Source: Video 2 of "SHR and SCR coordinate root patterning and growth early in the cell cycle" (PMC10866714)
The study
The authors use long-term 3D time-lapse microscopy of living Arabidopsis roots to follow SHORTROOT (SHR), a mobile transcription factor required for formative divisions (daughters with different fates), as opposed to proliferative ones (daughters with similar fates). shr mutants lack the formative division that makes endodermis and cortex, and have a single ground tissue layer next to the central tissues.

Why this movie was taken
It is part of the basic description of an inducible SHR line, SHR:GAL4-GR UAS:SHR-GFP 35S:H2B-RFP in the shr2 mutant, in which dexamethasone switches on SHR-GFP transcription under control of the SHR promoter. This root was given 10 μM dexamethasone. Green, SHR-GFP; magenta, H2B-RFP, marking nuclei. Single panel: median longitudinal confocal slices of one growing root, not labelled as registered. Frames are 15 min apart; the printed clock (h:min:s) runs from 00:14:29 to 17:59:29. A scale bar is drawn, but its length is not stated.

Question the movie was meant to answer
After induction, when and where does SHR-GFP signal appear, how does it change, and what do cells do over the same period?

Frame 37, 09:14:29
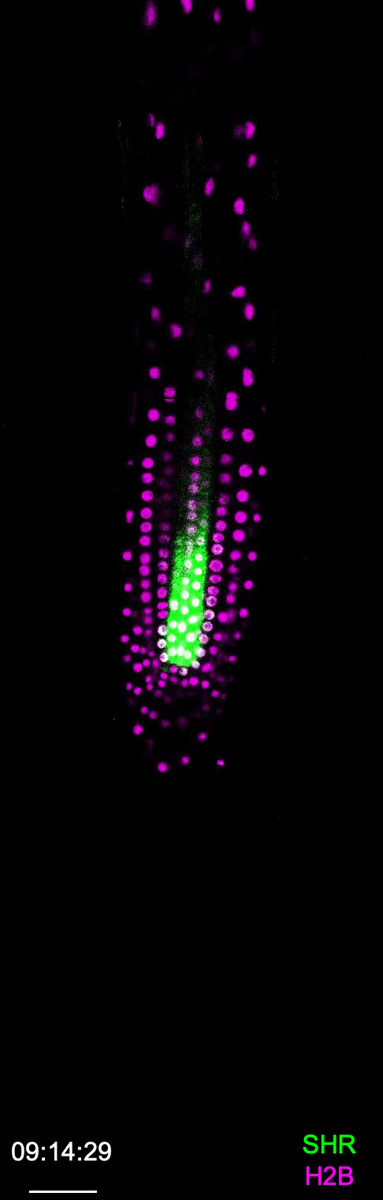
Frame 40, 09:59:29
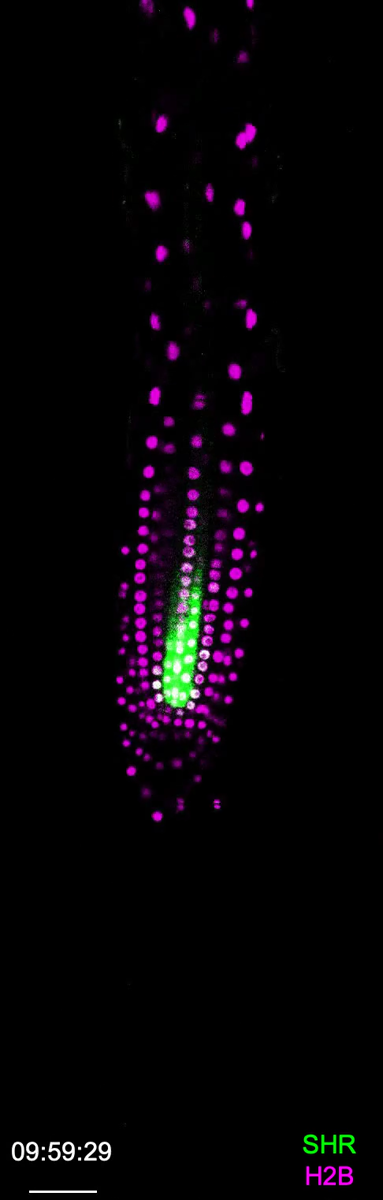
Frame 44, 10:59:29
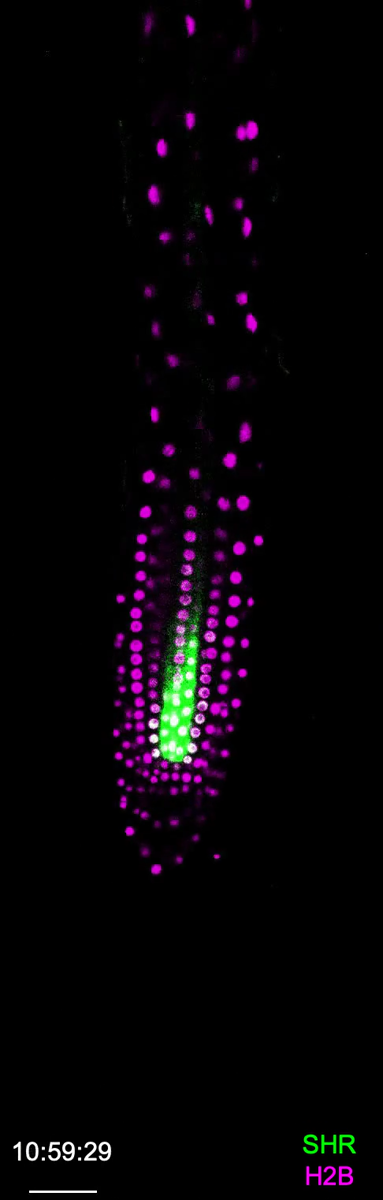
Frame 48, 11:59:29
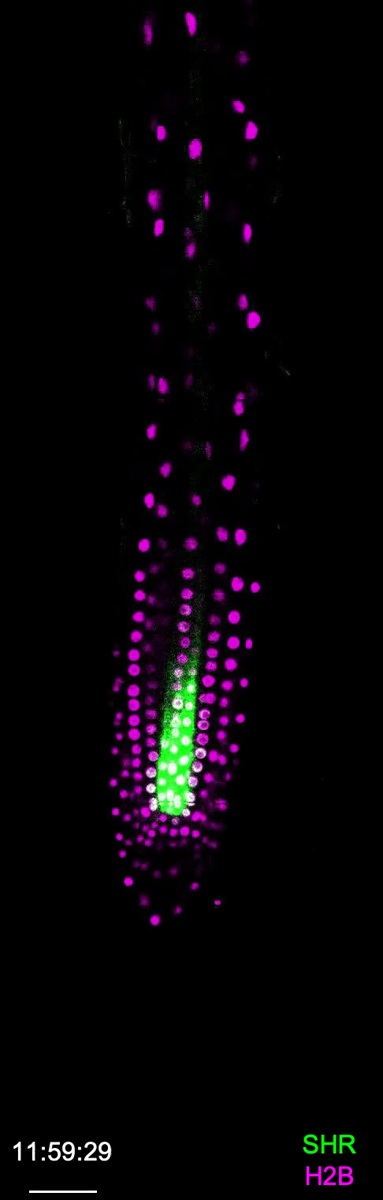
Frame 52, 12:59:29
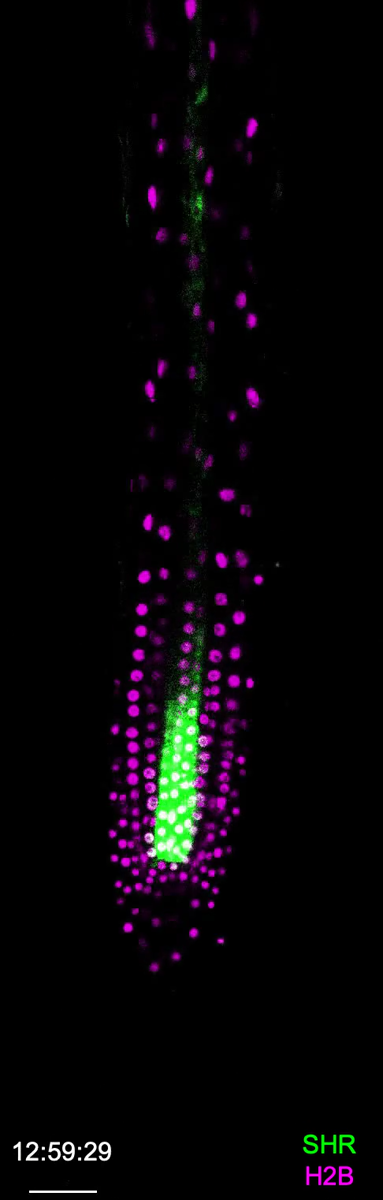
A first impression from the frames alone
Cells with low or moderate SHR turn formative before SHR-rich cells near the niche. Seen: the first radial pair (frame 39) comes from a cell that never held as much SHR as cells nearer the niche. Two farther shootward cells with only low SHR follow by frame 52, while SHR-rich cells near the niche divide later. Inference: a small amount at the right time may be enough, so the order of response follows each cell's cycle more than peak dose. Slower cycling close to the niche, known in roots, could also contribute.

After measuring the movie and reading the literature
Low-SHR root cells can divide formatively first
After SHORTROOT is switched on, in two of three measured cell files a cell with less of it made the layer-forming division before richer cells near the stem-cell niche, which the source paper already plots and explains by a low threshold read early in the cell cycle.

In a shr mutant root the ground tissue is one layer, and restoring SHR lets its cells divide radially into endodermis and cortex. The first reader saw the first such division in a cell far from the niche with modest SHR, and inferred that timing matters more than dose. The causal half cannot be tested here: no cycle marker was imaged, and nuclear size did not predict order significantly (p 0.14, n=8).

I aligned the movie to the tip and followed the right-hand file. Cell 9 entered mitosis at frame 38 and was a radial pair at 39, before all four richer cells 2-5 (peak ratio 0.38 against 0.72-0.97). A mitotic figure precedes the pair, so it is real. Three shootward cells followed, not two: 10 at 49-50, 11 and 12 at 51-52. Cells 11 and 12 were low (0.18, 0.09); cell 10 (0.43) was not. Niche-ward cells 4-6 divided at 49-54, almost together with them.

The left flank of the same root disagrees: SHR-rich cell 3 pairs first, and poorer cells shootward pair about ten frames later, after a proliferative division. Supplementary Video 3, an independent root, agrees with the right flank: cells 4 and 5 divide before cells 1-3, each of which holds more SHR. So the pattern holds in two of three measured files. A third root, the Video 10 control, shows the timing without measured SHR.

What this supports is limited: SHR level does not set the order (rho 0.40, p 0.37, n=7), and low SHR can be enough. It does not support a shootward-first rule. Cell 9's nucleus was already large before SHR arrived, which is awkward for the simple small-nucleus rule.

The paper already contains this. It claims that low transient SHR early in the cycle suffices, backed by synchronisation. Fig. 1d plots a file where the lowest-SHR cell 5 divides before cell 2 and the highest-SHR cell 1 makes no early formative division. The Supplementary Methods say position 1 divides later and less often, with boxplots from eight roots, and an independent study measured slow initials. Cells 2-5 have nearly equal medians and wide ranges there, so the detailed order is probably phase scatter.

What remains new is a description of four cells beyond the usual positions in one root. The observation is partly confirmed, the idea is the paper's own, and interest is low.

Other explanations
1. Slow cycling near the quiescent centre: about 50% as a contributor. For: cell 1 median about 18.5 h against about 12 h for cells 2-5; Rahni and Birnbaum gradient; cells 1-2 stay single longest in Video 3 and the right flank. Against: cells 2-5 have nearly equal medians, and left cell 3 divided before shootward cells.

2. Chance phase scatter with no shootward-first rule: about 65% for the detailed order. For: the two flanks of this root disagree; wide overlapping ranges; scattered order in Ext. Data Fig. 7. This is compatible with the main explanation.

3. Overlapping nuclei or plane change faking pairs: under 5% for cell 9, 5-10% for cells 4 and 5. Mitotic figures precede pairs at 9-12 and at cell 5 in Video 3.

4. Display or depth lowering shootward signal: about 10%. Ratios still rank them low; raw data not available.

5. High SHR delays division: about 5%. Video 3 order is exactly inverse to SHR, but position is confounded, and left-flank cell 3 contradicts it.

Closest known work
Nearest: PMC10866714 (opened; source paper): same line, dose and conclusion, 8 fully induced roots. Left as new: only descriptive SHR ranks for four cells (9-12) beyond its usual positions, in one root.
PMC6446972, Rahni and Birnbaum 2019 (opened in passages): slow initials, steep gradient over about four cells, then uniform; no SHR induction.
PMC3841101 and PMC7768756 (not opened): quiescence and BAM1/2 background. Searches did not return the earlier dose-dependence or bistable-model papers, so no comparison is made.

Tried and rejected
Thin bars at frames 14-29 looked like anaphases; they are a tile seam. Neither nuclear size (p 0.14) nor peak SHR (p 0.37) predicted order significantly in 7-8 cells; areas were noisy, so these nulls are weak. A general shootward-first rule was rejected: the left flank contradicts it. Automatic tracks fail for several cells after frame 47, so later timing was read by eye from aligned strips. Not run: 3D tracking, a cycle marker, SHR in Video 10.

